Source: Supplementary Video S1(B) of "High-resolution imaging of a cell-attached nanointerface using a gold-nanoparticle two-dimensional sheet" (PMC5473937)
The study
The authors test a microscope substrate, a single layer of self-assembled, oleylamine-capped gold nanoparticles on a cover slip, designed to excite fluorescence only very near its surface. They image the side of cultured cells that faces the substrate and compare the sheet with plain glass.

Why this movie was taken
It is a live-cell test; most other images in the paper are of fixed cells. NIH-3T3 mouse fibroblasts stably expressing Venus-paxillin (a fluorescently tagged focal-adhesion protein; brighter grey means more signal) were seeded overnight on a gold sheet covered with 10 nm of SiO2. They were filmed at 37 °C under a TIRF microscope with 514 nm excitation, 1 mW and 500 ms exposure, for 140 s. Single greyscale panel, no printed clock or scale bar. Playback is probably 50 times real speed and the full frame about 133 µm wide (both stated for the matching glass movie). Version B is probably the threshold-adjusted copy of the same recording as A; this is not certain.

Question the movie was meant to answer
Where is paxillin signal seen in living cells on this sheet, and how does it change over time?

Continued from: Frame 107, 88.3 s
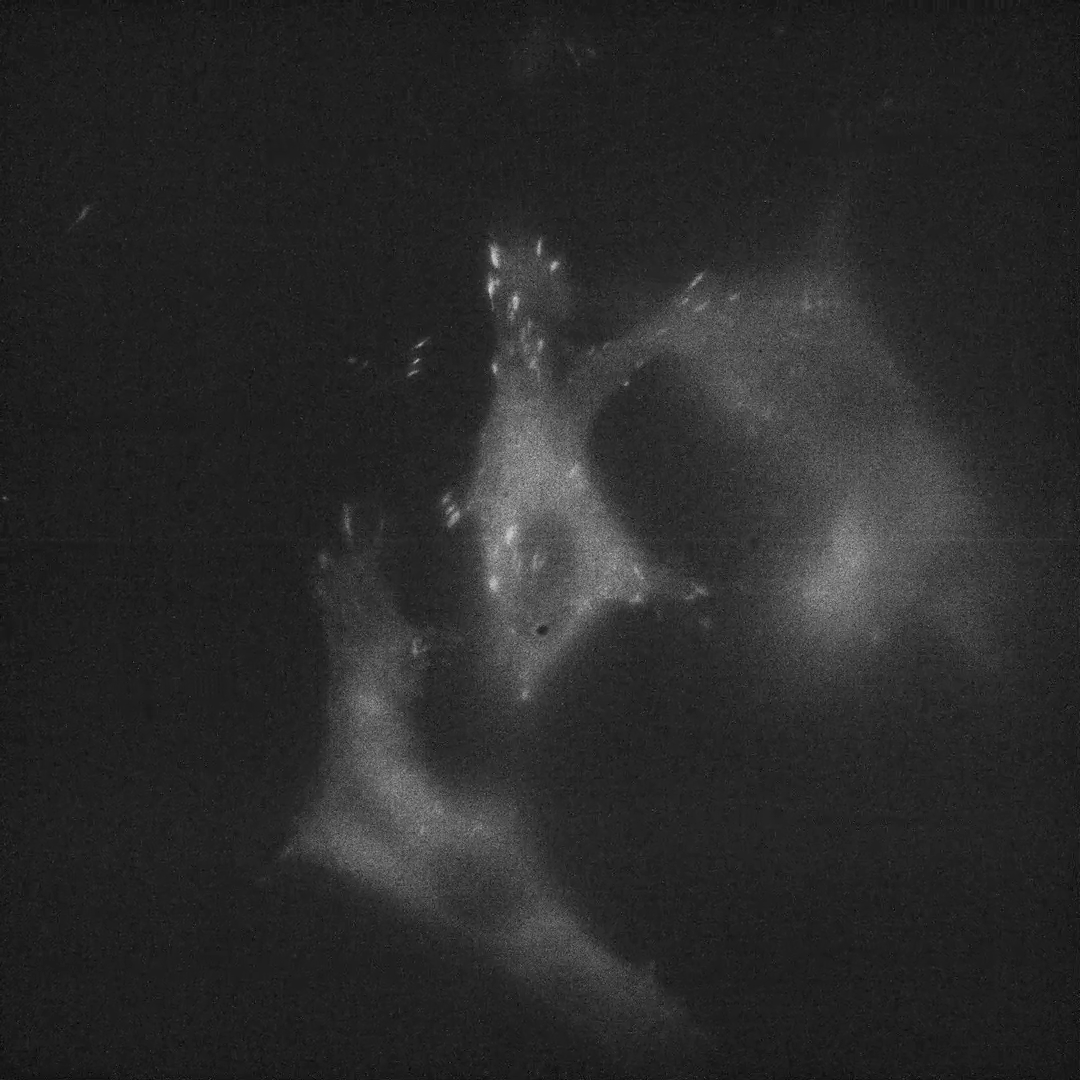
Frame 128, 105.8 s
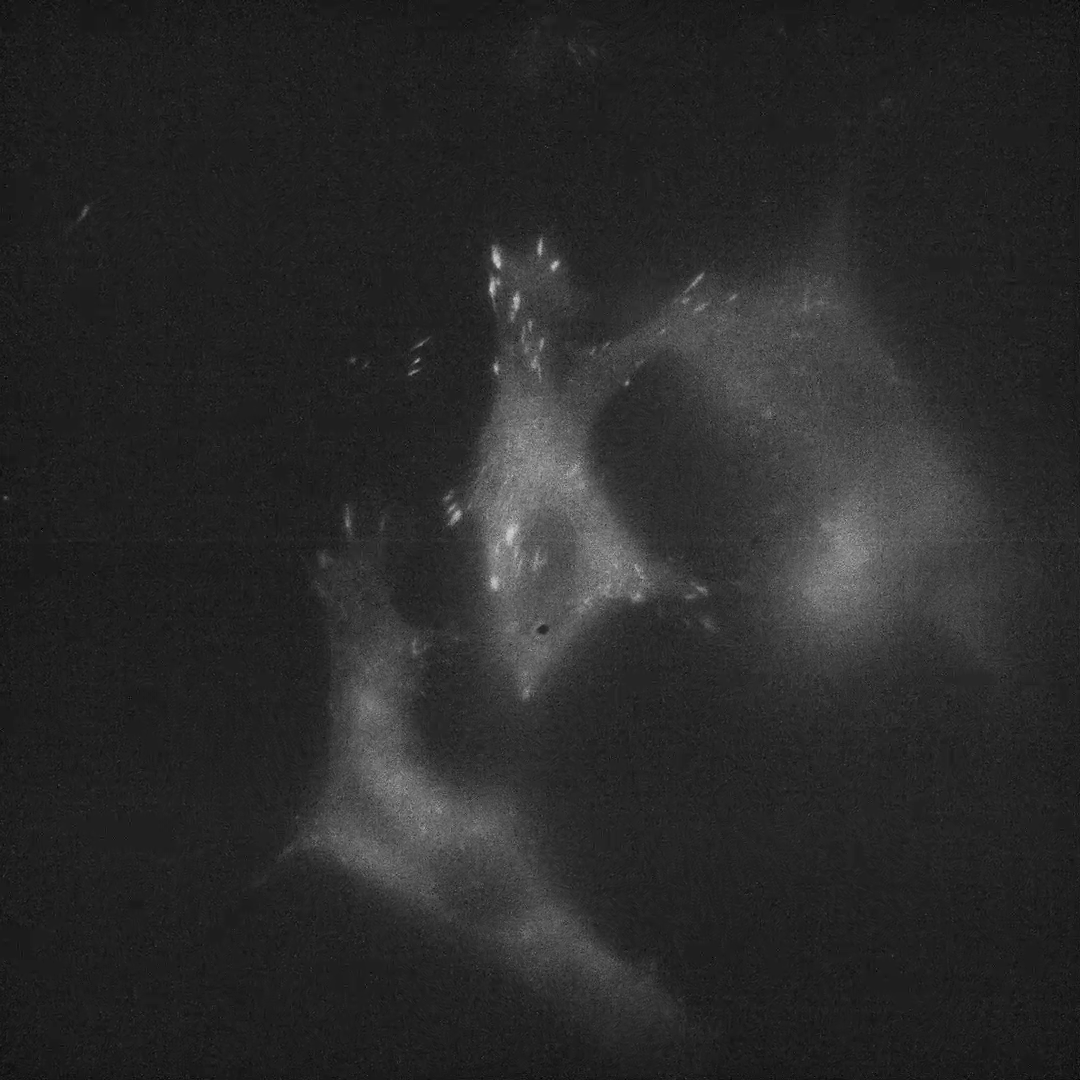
The central fibroblast settles into its new shape: after the withdrawal, the upper arm's margin creeps in by less than 1 µm and then stays level with its outermost paxillin plaques, without sending out a new protrusion. A plaque on the far side of this new margin has gained paxillin since the edge reached it, while plaques only a few micrometres away have changed little. Recruitment to an adhesion that now carries more load could explain this, although force is not measured and a drop in tension could also pause the edge.

The lower neighbour's second front streak roughly doubles in signal and becomes distinct. The isolated streaks and the broad neighbour's plaques do not strengthen meanwhile, so local adhesion assembly explains it better than focus. Build-up this fast is plausible, since paxillin clusters in stimulated osteoblasts assemble with a half-time near 50 s (PMC3460167).

The dots below the side protrusion's tip regain their starting signal, so those contacts probably persisted through a spell of poorer focus. The dots on its upper side remain missing, which marks them as individually lost. The broad neighbour's haze shifts by about another 1 µm, without any new plaques.

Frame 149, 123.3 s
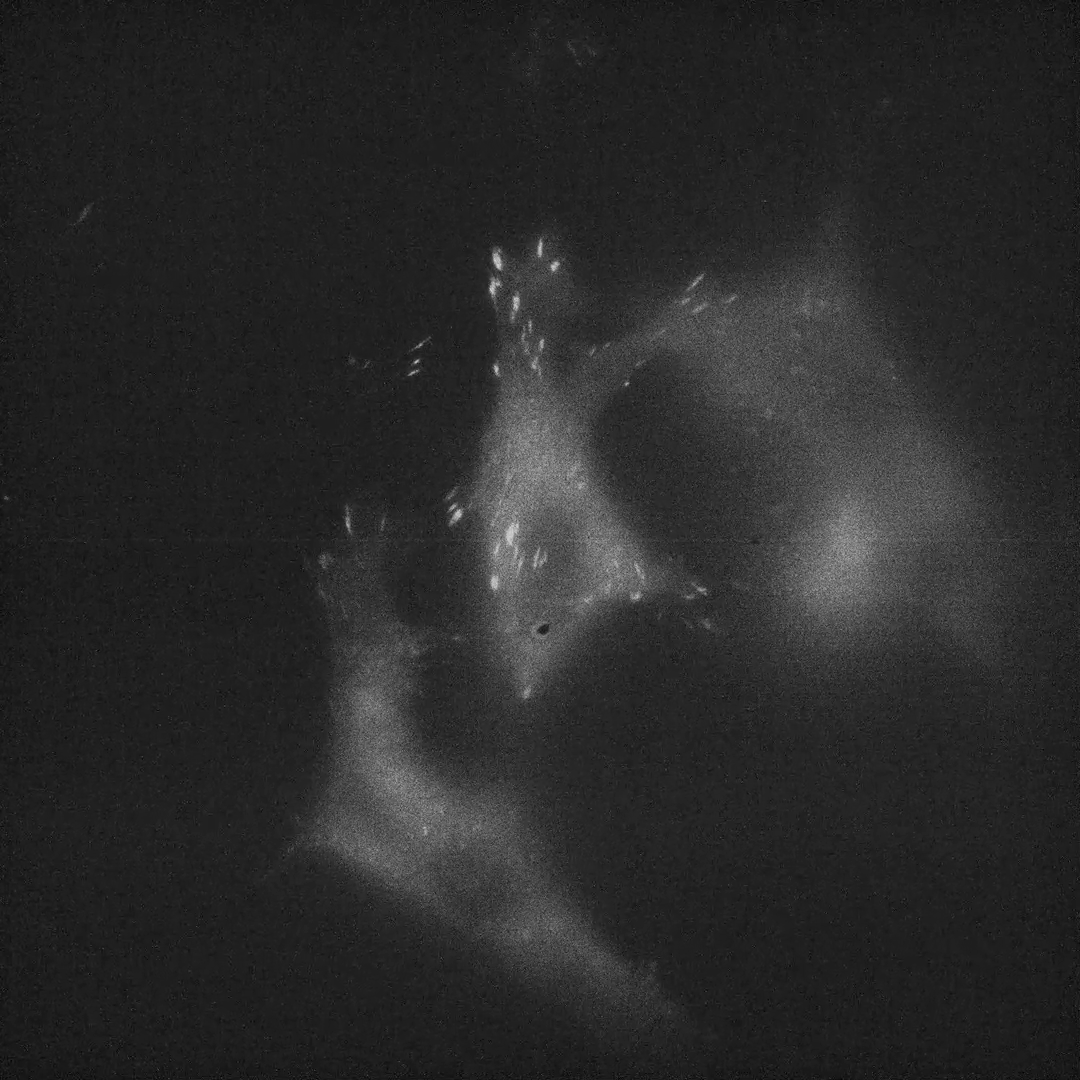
The fibroblasts rebuild individual adhesions while their main outlines change little. The lower neighbour's new front streak doubles in paxillin signal again and reaches about 2 µm, and the older streak beside it strengthens. In the central cell, a short pair of streaks beneath the nucleus and the plaque on the far side of the upper arm's margin also gain paxillin. The broad neighbour's plaques do not, so focus alone is an unlikely cause; local maturation of loaded adhesions fits better.

The upper arm still ends at its outermost plaques, but the streak on its margin slides inward by a further 0.5 µm while keeping its paxillin. The plaque thus moves with little loss, probably by slipping or by disassembling at its outer end and growing at its inner end.

The lower neighbour's corner process fades and the haze beside it draws in by about 1 µm, probably the start of a local withdrawal. The isolated streaks beside the central cell persist, but they have not regained the half of their signal lost earlier, unlike plaques in the arm. This slightly favours remnants no longer resupplied with paxillin, though the neighbour's arm plaques stay dim as well.

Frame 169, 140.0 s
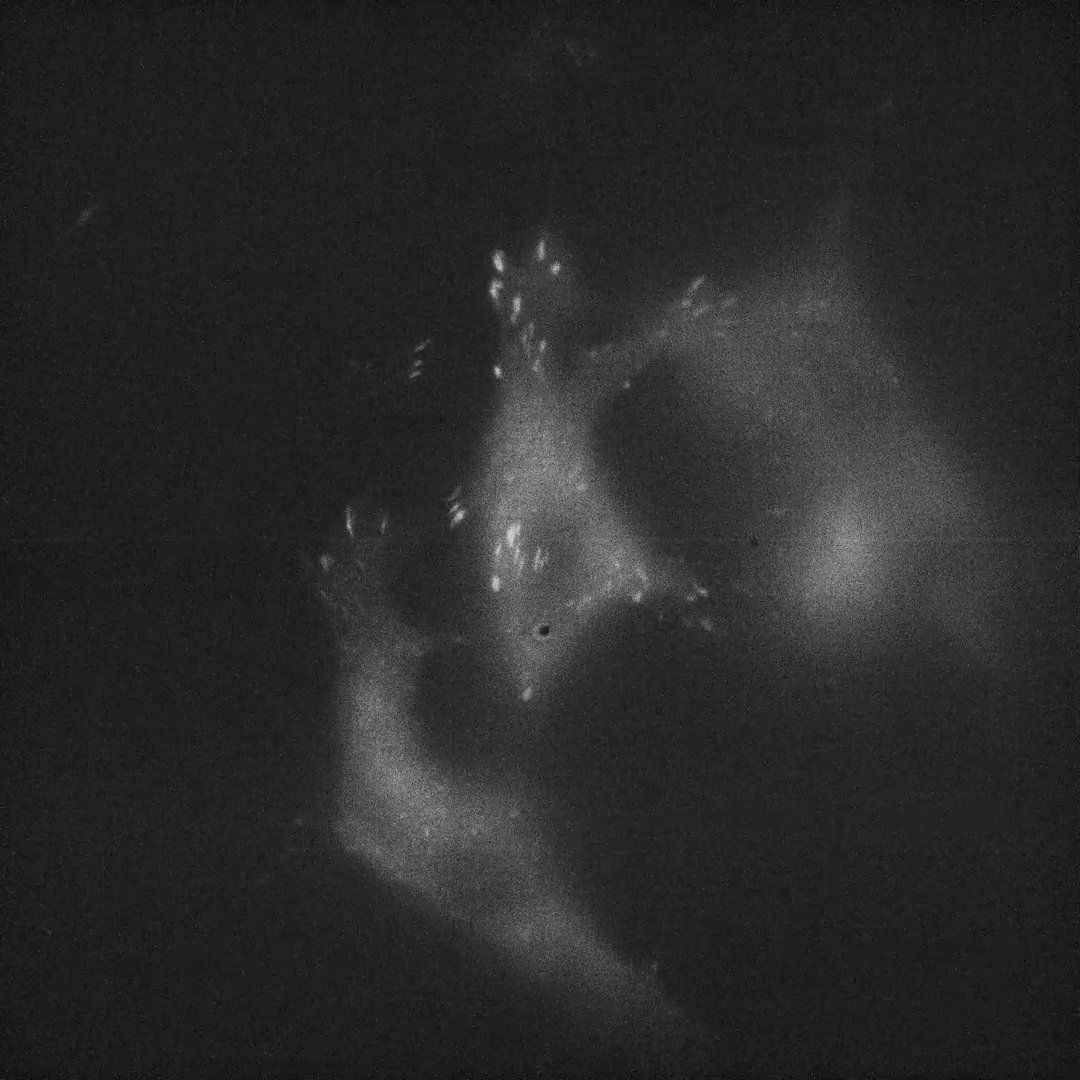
The lower neighbour pulls in its outer corner and the margin beside it, while its two front streaks, one of them formed during the movie, hold. The corner haze rounds off and moves inward by roughly 4 µm, mostly in the second half of the interval, and the thin process there is lost except for faint specks beyond the new edge. These could be remnants of adhesion or retraction fibre. The opposite margin and the internal dots stay nearly fixed, so this is local withdrawal, possibly with lifting, rather than movement of the whole cell. The corner carries no large plaques, so weak anchorage probably yielded to cortical and actomyosin tension, much as in the central cell's upper arm.

The central cell's plaques now stay in place, and slight softening of streaks in all three cells suggests defocus. Over 140 s, thin, poorly anchored margins retracted while most large paxillin-rich adhesions persisted. They were not static: the outermost arm plaque and the cluster on the opposite edge had slid inward by roughly 1.5 µm, some adhesions had gained paxillin, and the small upper dots of the side protrusion had nearly disappeared.

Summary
NIH-3T3 fibroblasts grip the sheet through integrin adhesions, whose paxillin-containing plaques link matrix to contractile actin. Force is not measured here, so the mechanics are inferred. From the start, the lower neighbour's process toward the central cell shortened and haze at the end of the central cell's upper arm thinned. At about 54–56 s the arm's strand parted from its tip contact, leaving a faint streak for roughly 10 s. It then withdrew at about 0.4 µm/s, slowed from about 75 s at the large plaques, and nearly stopped by 105 s after some 17 µm. The lower neighbour's outer corner retracted by roughly 4 µm at 123–140 s.

Most large plaques persisted, but not unchanged. The arm's outermost streak lost about 3 µm from its far end and its centre slid 1.7 µm inward; the cluster on the edge facing the lower neighbour slid about 1.5 µm. Weakly anchored margins thus gave way, probably to cortical and actomyosin tension, with light stress a possible contributor.

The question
Paxillin appears mainly in short streaks and dots at the cell base, concentrated in the upper arm, beneath the body and at protrusion tips. Diffuse haze, probably cytosolic paxillin, also fills all the cell bodies, so signal is not confined to adhesions. Over 140 s most large plaques persist (0, 70.8 and 140 s), haze retreats with withdrawing margins, and a few adhesions are lost, gained or moved.

The movie answers location clearly but change over time only partly. Plaque signal across the field dips to about 60% near 53–71 s and recovers to about 85%, while cytosolic haze hardly falls, so focus shifts confuse turnover. Only differences between neighbouring adhesions are reliable. In the matching glass movie, plaque signal falls steadily to less than a fifth. With different cells and uncontrolled focus, the comparison cannot measure surface selectivity.

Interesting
1. The broad neighbour's brightest haze moves about 8 µm toward the end carrying its connecting arm between 0 and 140 s, while plaques on that arm only drift. Its thick cell body or cytoplasm may be moving over fixed anchors. The movement is fairly certain, its cause is not. Nuclear and membrane labels with confocal z-stacks would test this.

2. Adhesions turn over individually. The side protrusion's upper dots vanish by about 60 s and only a trace returns, while the lower dots recover fully; the plaque on the central cell's concave edge also fades throughout. Conversely, a streak absent at 0 s appears at the lower neighbour's front from about 88 s. Neighbouring controls make this fairly certain. Focus-locked imaging with a second adhesion marker such as vinculin would test it.

3. Arm withdrawal slows at large plaques. The outermost one slides and compacts with its paxillin retained, and the plaque across the new margin gains roughly half or more paxillin. Adhesions may brake retraction while remodelling under load. The movement is clear, the mechanical role a guess. Traction force microscopy on a soft substrate, laser cutting of one plaque, or myosin inhibition with a blebbistatin variant stable under this excitation would test it.

